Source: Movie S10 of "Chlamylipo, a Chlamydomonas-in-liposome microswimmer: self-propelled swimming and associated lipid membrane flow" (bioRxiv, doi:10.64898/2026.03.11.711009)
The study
The authors enclose a living green alga, Chlamydomonas reinhardtii, in a giant lipid vesicle (a "chlamylipo") and study its movement, its membrane and the fluid inside and outside it. The strain in this movie is not stated.

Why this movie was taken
Tiny fluorescent beads (bright spots) were added to the external fluid as flow tracers. This clip is the flagellar-plane (f-plane) view, looking perpendicular to the swimming direction; a companion clip shows the median plane. Only beads within about 1 µm of focal depth were observed. Right: whole field; left: enlargement of the red box. Coloured lines are bead trajectories; their light-to-dark scale is not explained, but probably marks time. The cell, membrane and front-back direction are not labelled. Recorded at 600 fps, played 100 times slower; 50 frames, about 83 ms. The matching figure gives 83.3 to 166.7 ms for this view. No clock or scale bar is visible in the frames supplied.

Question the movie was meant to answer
How, if at all, does the fluid outside the liposome move in this view, and on what time scales?

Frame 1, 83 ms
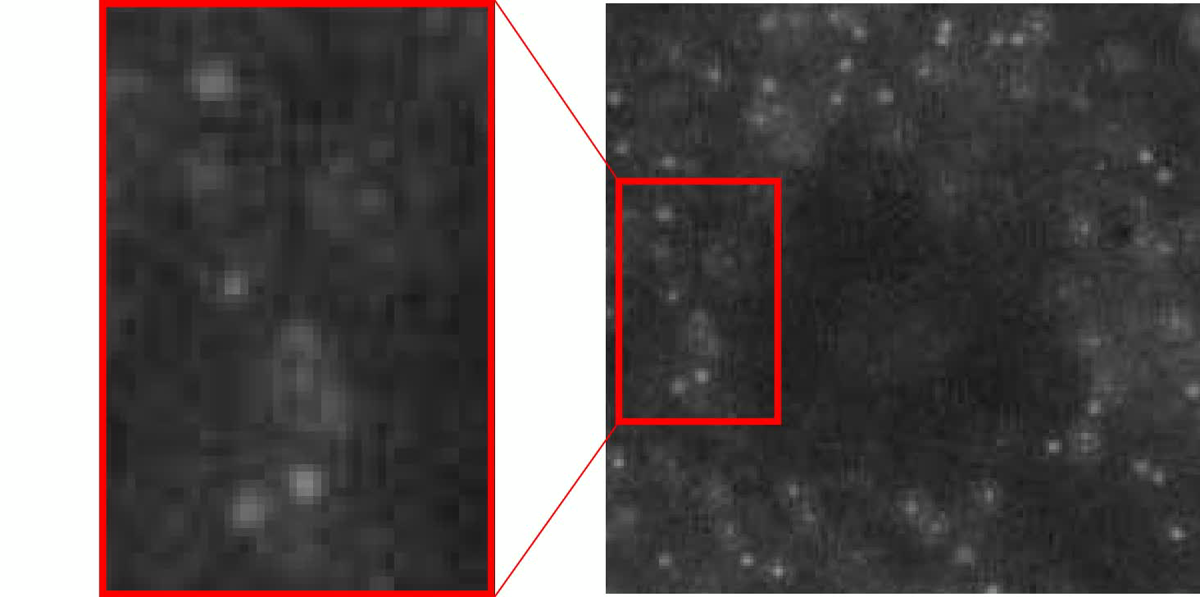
A chlamylipo is a living Chlamydomonas sealed inside a giant lipid vesicle, so its two flagella never touch the fluid through which the whole assembly must swim. In free cells, the flagella beat in a breaststroke at roughly 50 to 60 Hz, pulling fluid back in the power stroke and partly returning it in recovery. Here each stroke can act on the outside only through the enclosed fluid and the membrane, by bulging the bilayer or by dragging its fluid lipids along the surface. At this scale viscosity dominates and flow stops almost as soon as forcing stops, so a perfectly reciprocal deformation would shake nearby fluid without net transport. The beads test this: to-and-fro motion at the beat period would report the stroke, while drift over several beats would report net flow. About 83 ms should cover four or five beats, with 10 to 12 frames each.

The external fluid is now seeded with beads around a dark, bead-poor centre, probably the vesicle, which excludes them. The boxed fluid lies along one flank and holds a few sharp beads; the fainter smudges are probably beads out of focus. The cell and flagella cannot be made out, and one frame cannot show whether anything is moving.

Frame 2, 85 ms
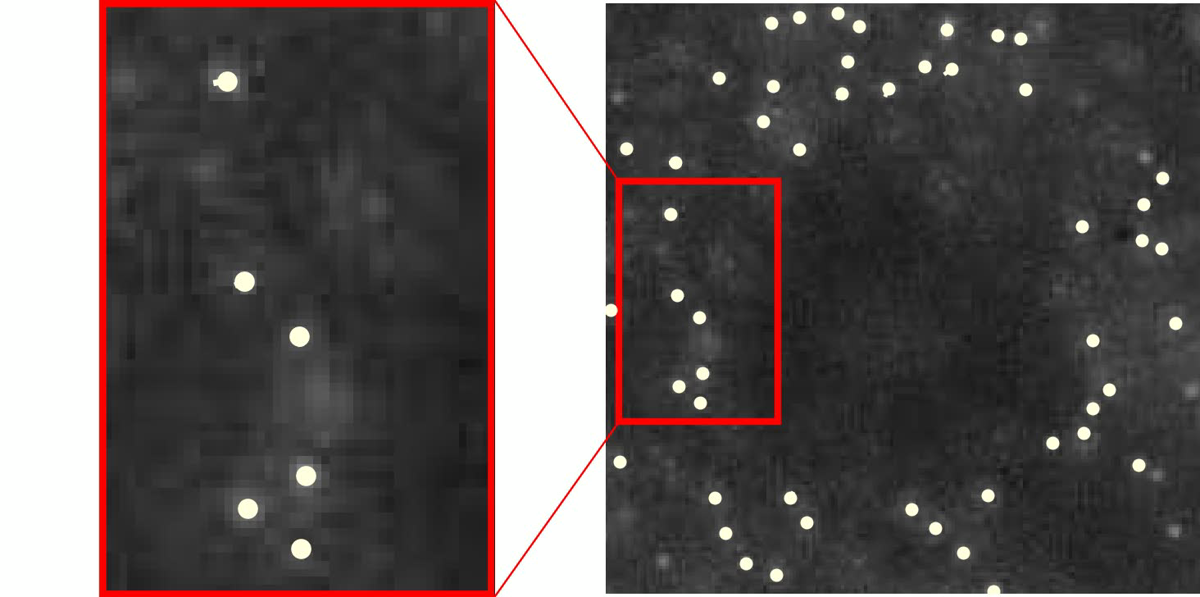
The external fluid beside the vesicle probably moved slightly during this 1.7 ms step, about a tenth of a typical free-cell beat. In the boxed flank, the two upper beads shifted toward the dark centre, while one lower bead moved mainly along the flank and its neighbour barely moved. Several beads elsewhere on this side also shifted inward. On the opposite side, the few beads I can match between frames hardly moved, so the fluid is not simply being carried sideways as one block.

The displacements are small, and the discs are tracking marks placed over the beads, not a change in fluorescence. A stroke inside could draw fluid inward where the membrane retracts or shears past it, but Brownian motion and tracking error could contribute. Only the first short trajectory segments exist, so this step cannot distinguish part of a beat-period oscillation from steady drift; a reversal within the next several frames would favour oscillation.

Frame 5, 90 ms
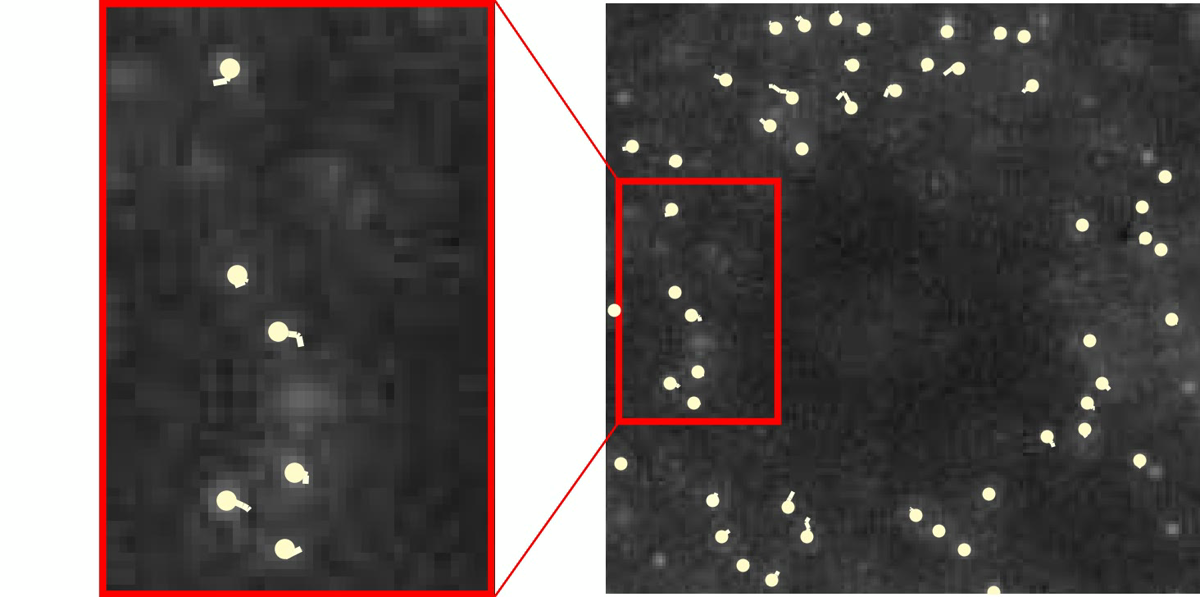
The external fluid is now moving coherently, with the direction depending on position around the vesicle. Beads in the lower boxed flank move outward, away from the vesicle, and the middle one bends from a short run along the flank into an outward run that quickens toward 90 ms. Beads in the sector past the foot of the box also move outward. By contrast, beads past its top move obliquely inward, as do several on the lower opposite flank.

Neighbours sharing a heading make Brownian motion alone unlikely, and opposed headings rule out simple stage drift. Probably one phase of the flagellar stroke is changing the vesicle's shape or shearing its membrane, displacing fluid in some sectors and drawing it in elsewhere; vesicle translation or rotation could contribute. The second boxed bead has turned from inward to outward, but most neighbours show no clear reversal. Five milliseconds is only about a quarter of a free-cell beat, so oscillation and net drift remain unresolved.

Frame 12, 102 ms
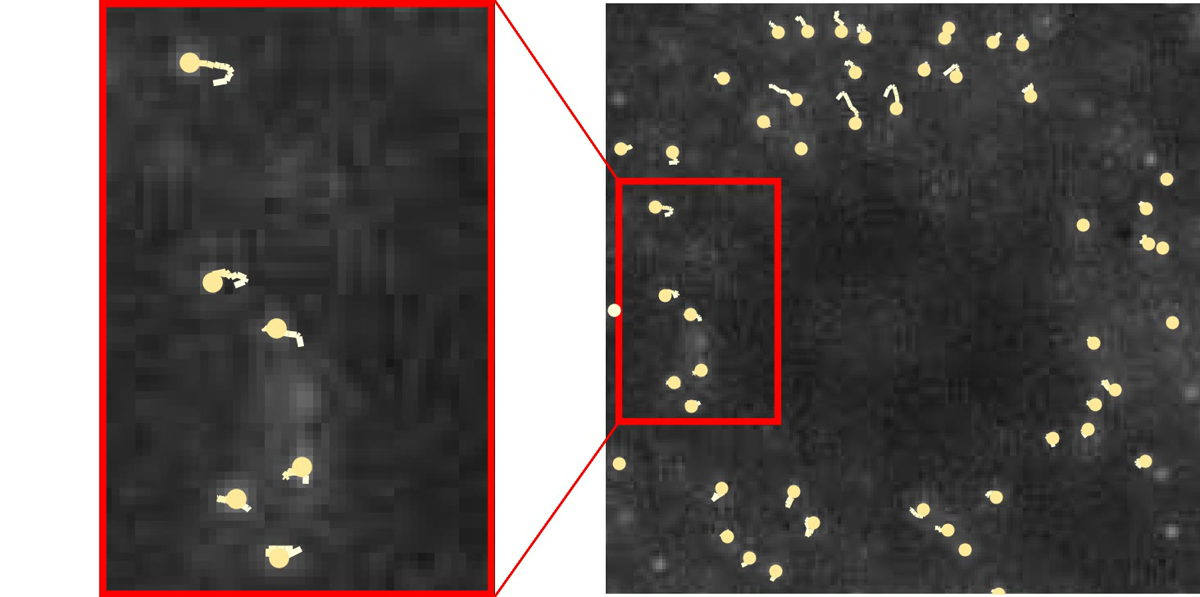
The external fluid is now swinging back, and the reversal favours oscillation over steady drift in several sectors. The lower four boxed beads ran outward until about 92 to 97 ms, then turned inward. Beads past the foot of the box turned inward at nearly the same time, while several on the lower opposite flank switched from inward to outward. The earlier run lasted roughly 10 ms, about half a free-cell beat, so the enclosed flagella have probably passed from one stroke phase to the other.

The fluid does not reverse everywhere at once. The upper two boxed beads kept moving outward, faster after about 99 ms, and two beads past the top moved inward until about 97 ms, then nearly stalled. Inflow in some sectors with outflow in others fits a vesicle changing shape at nearly constant volume, although rocking or membrane shear could contribute. Some beads retrace much of their path, others do not; without a full cycle, net drift remains open.

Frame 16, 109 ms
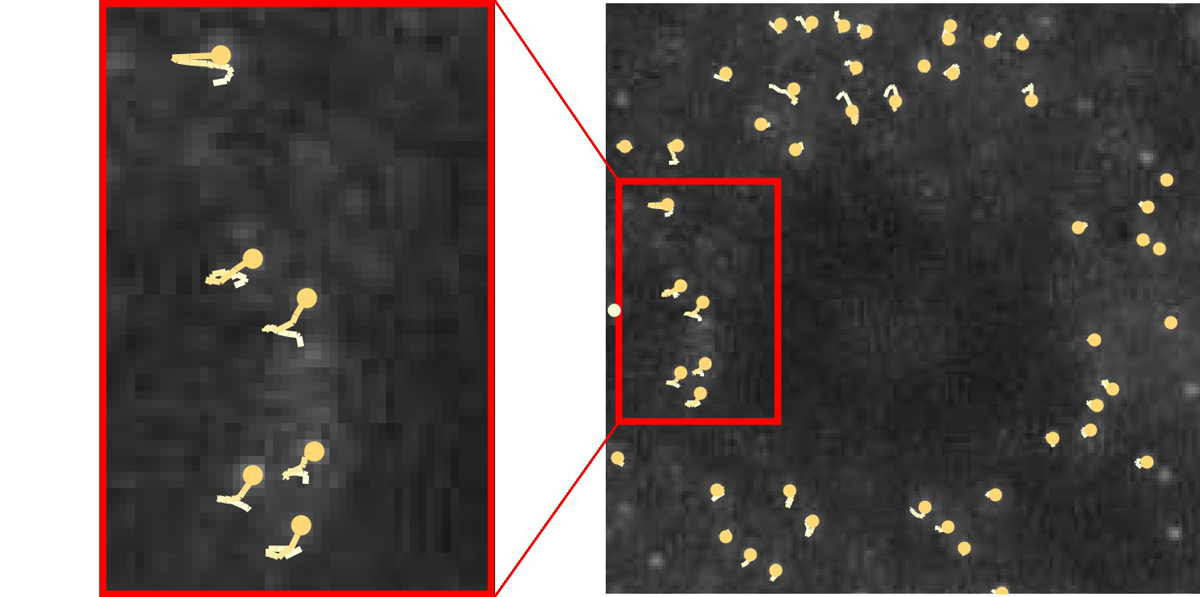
The whole boxed flank is now drawing fluid inward, toward the vesicle and along its side toward the top sector. The upper two beads, which had lagged, stop moving outward by about 104 to 105 ms and turn inward. The lower four were already returning and speed up after 104 ms. Meanwhile, several beads past the top swing outward and a few on the upper opposite flank edge inward, but those past the foot barely move. Flank inflow with outflow at one end fits a vesicle narrowing and extending, or shifting, toward that end, probably driven by a new flagellar stroke phase; membrane shear could add to it.

The upper beads moved inward early on and do so again roughly 20 ms later, close to one free-cell beat. The boxed beads do not retrace their outward paths: each is now displaced along the flank from where it began. This hints at net transport, but matching beat phases over further cycles are needed to establish it.

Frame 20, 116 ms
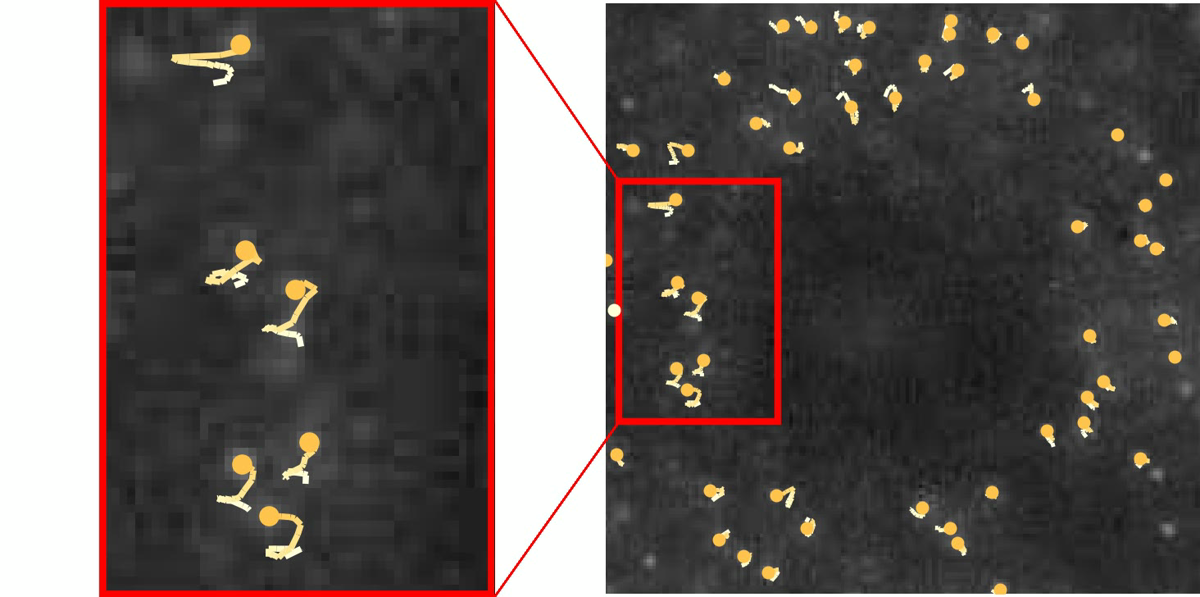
The external fluid is starting another outward swing along the boxed flank, so the oscillation now completes nearly one cycle. The lowest boxed bead turns outward at about 110 ms and runs furthest; the next three up turn by 112 to 114 ms, one of them barely. The top bead runs inward until about 112 ms and has only begun to creep back by 116 ms. The previous outward run of the lower beads began roughly 25 ms ago, somewhat longer than a free-cell beat.

Beads on the lower opposite flank move inward at the same time, and those past the foot of the box slide toward the boxed side. This antiphase between flanks, also seen in earlier swings, fits the vesicle rocking or shifting sideways better than the symmetric narrowing I suggested at 109 ms. Slightly unequal forcing by the two flagella could cause it, but neither is visible.

Several boxed beads are back near their starting distance from the vesicle yet displaced along it toward the top sector, strengthening the hint of net transport. One cycle cannot confirm it.

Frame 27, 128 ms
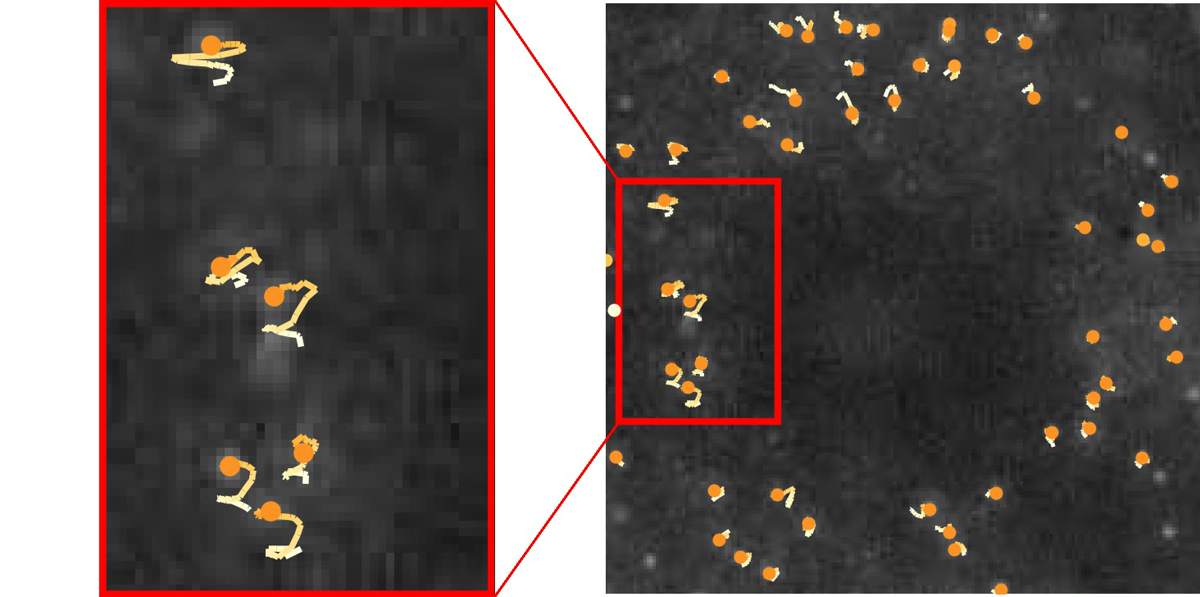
The swing sweeps along the flank instead of moving as one block. The lower boxed fluid finishes its outward run at about 119 to 121 ms, stalls, then starts edging back by 124 to 128 ms, while the upper three beads are still moving outward. The same lag appeared in the previous cycle, and the lower beads' turns are again 25 to 30 ms apart, suggesting about 35 to 40 Hz, slower than typical free-cell beating. Load from confinement could slow the flagella, but enclosure alone need not: another vesicle in this study shows a rhythm of about 52 Hz in cell position and membrane shape.

The lower opposite flank edges outward throughout this interval and the upper one joins from about 124 ms, while many beads directly past the top shift slightly inward. Outflow at both flanks with inflow at the top fits shape change, so rocking alone, which I favoured at 116 ms, is insufficient.

At their second outward extreme, the lowest two beads on the outer side lie farther toward the top sector than at their first. This phase-matched offset strengthens the case for net transport, which staggered, non-reciprocal membrane motion could produce.

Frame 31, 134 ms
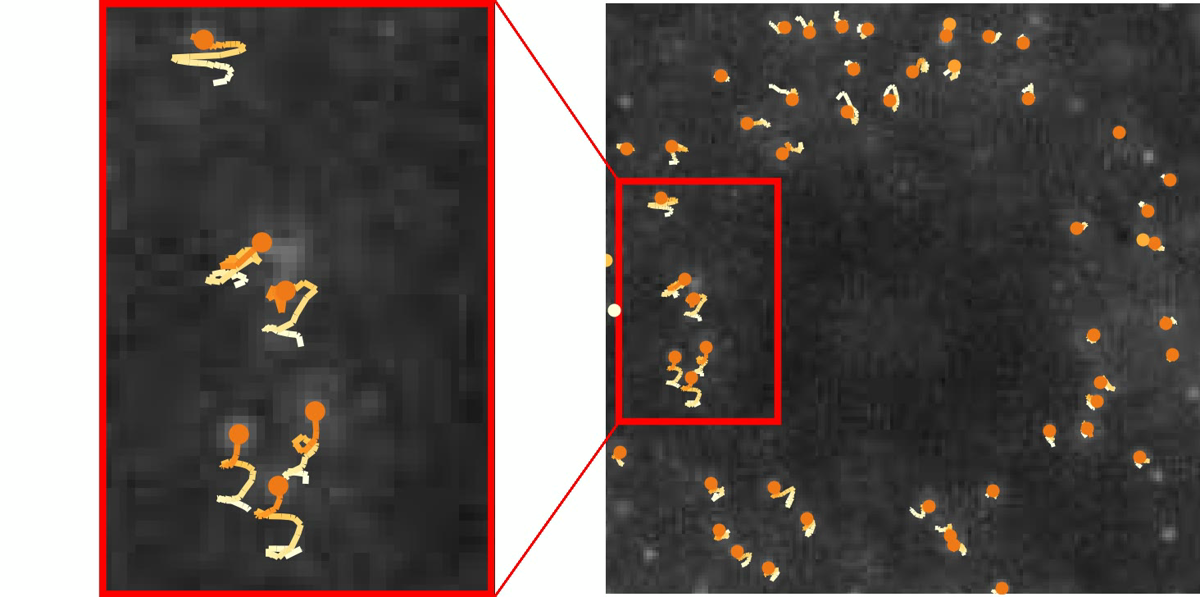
The boxed flank has entered its second return swing, which is adding a further step along the vesicle. The lower three beads, nearly stalled at 128 ms, accelerate from about 129 to 131 ms and run toward the top sector, with only slight inward motion. The second bead turns inward at about 130 ms and the topmost only at 133 to 134 ms, so the lag persists. These events follow their counterparts by 25 to 29 ms, again supporting 35 to 40 Hz. The third bead's brief kick is probably a tracking error.

Outward runs are mainly radial, whereas returns carry fluid along the flank; five of the six beads now exceed their earlier advance. This non-retracing path is how a periodic stroke can pump viscous fluid, probably by combining membrane bulging with tangential shear, though vesicle translation could contribute.

Meanwhile, fluid past the foot moves inward, top-sector beads slide toward the boxed side, and several opposite-flank beads edge inward, so flank antiphase is not constant.

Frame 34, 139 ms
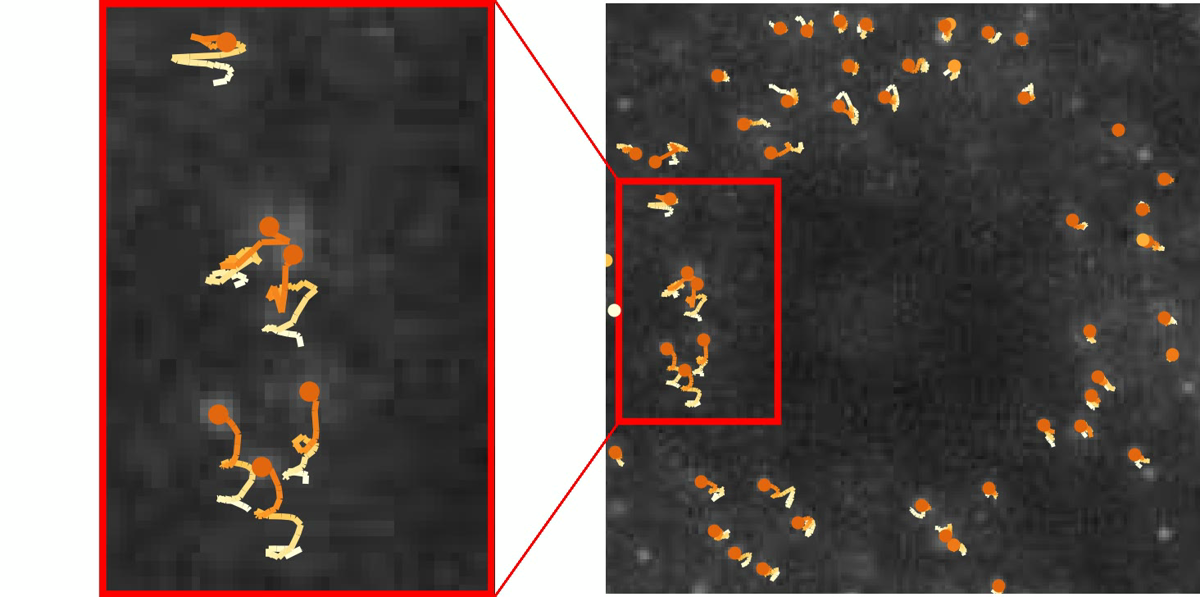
The lower boxed fluid is still running fast toward the top sector and is now bending outward into its third outward swing, so the oscillation spans two full cycles. The lowest bead turns outward by about 136 ms and the next two by 138 ms, each 24 to 26 ms after its counterpart, and bead speed over the whole field reaches its highest value of the clip at about 136 ms. This supports roughly 40 Hz forcing, presumably a new stroke phase of the unseen flagella. The topmost bead moves inward and then nearly stalls, preserving the lag; the second bead's brief inward-outward jog may be tracking error.

The lower beads trace a staircase, and each new outward turn lies farther toward the top sector than the last. This repeated phase-matched advance is the best evidence yet for net transport beside the vesicle, although slow vesicle translation could contribute.

Most opposite-flank beads move inward while foot and many top-sector beads slide toward the boxed side, as near 116 ms. This recurring sideways phase probably includes vesicle rocking or shifting, but the lagging upper boxed fluid argues against rigid drift alone.

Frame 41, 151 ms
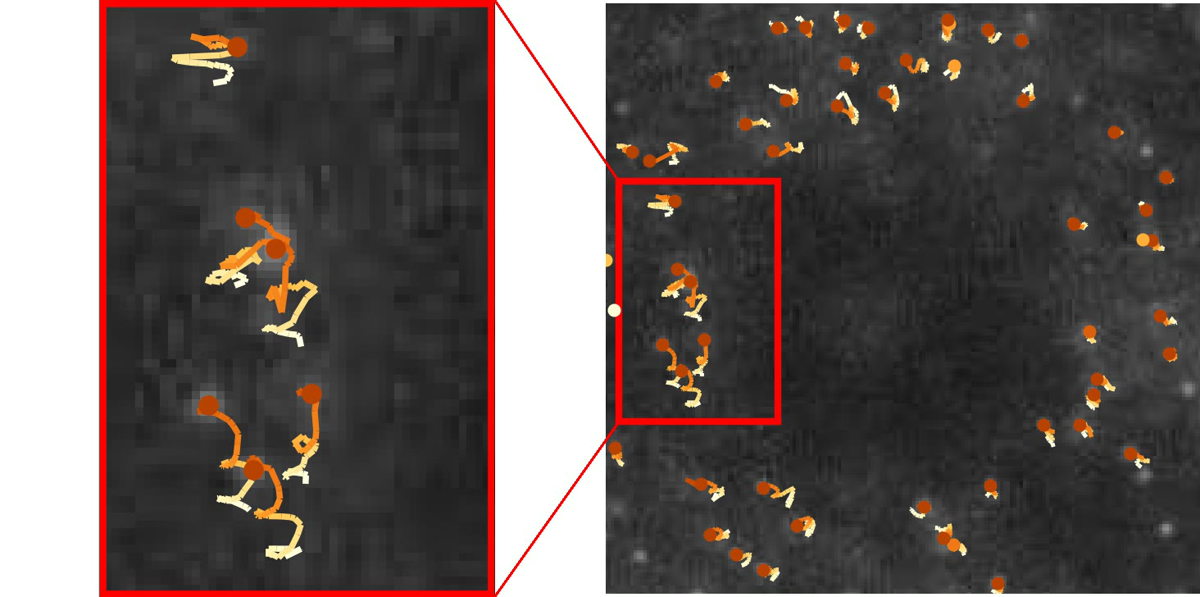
The third outward swing is ending beside the vesicle, and it sweeps up the flank as the earlier ones did. The lower three boxed beads reach their outward limit at about 143 to 146 ms, then edge inward, about 24 ms after their previous limit. The next two up are still drifting outward at 151 ms, while the topmost moves inward until about 145 to 148 ms and only then starts out. This is almost the pattern seen at 128 ms, so the lag recurs each cycle, presumably set by stroke-driven membrane motion near 40 Hz.

This phase adds little progress along the flank: the fourth and lowest beads end almost level with where they began. Yet the lower three reached this outward limit well beyond the last one toward the top sector, so the preceding return swing supplied most of the advance. That supports phase-dependent pumping over uniform drift, though vesicle translation is not excluded.

Elsewhere, motion is small and mixed; some top-sector beads shift slightly outward or toward the boxed side.

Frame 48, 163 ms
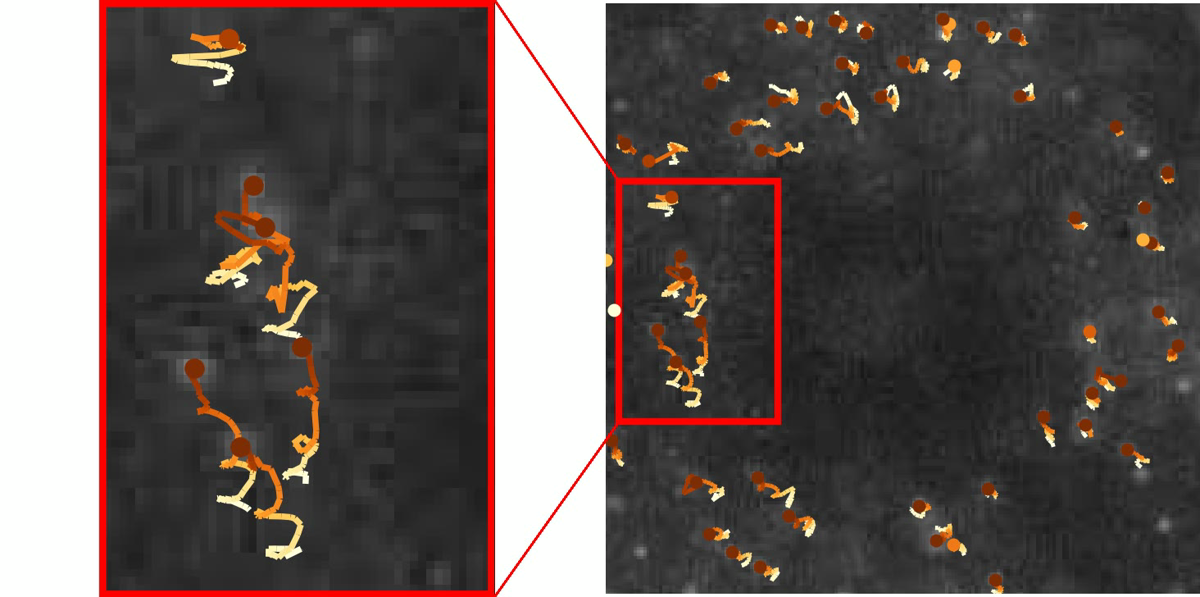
The lower boxed fluid makes its third advance along the vesicle. All three lower beads speed up toward the top sector from about 153 to 155 ms, then almost stop by 160 ms. Similar runs began near 104 and 130 ms, so three pulses about 25 ms apart now support phase-locked pumping near 40 Hz, presumably one push per beat of the hidden flagella. Each pulse again ends in a stall, not a full backflow, which is how net displacement accumulates. This run leans slightly outward rather than inward, so the path varies between cycles.

The third bead makes the widest swing on the flank, running outward until about 158 ms and already well on its way back by 163 ms. Its fluorescence travels with the track, so this is real motion of the fluid. It turns no later than the lower beads, so the earlier lag is not repeated in the same form; the topmost track has ended and cannot test it.

Beads past the top and foot also slide toward the boxed side, and most on the opposite flank edge toward the top sector. That shared component suggests vesicle motion or bulk drift contributes, but the lower boxed beads generally travel farther, so local forcing remains likely.

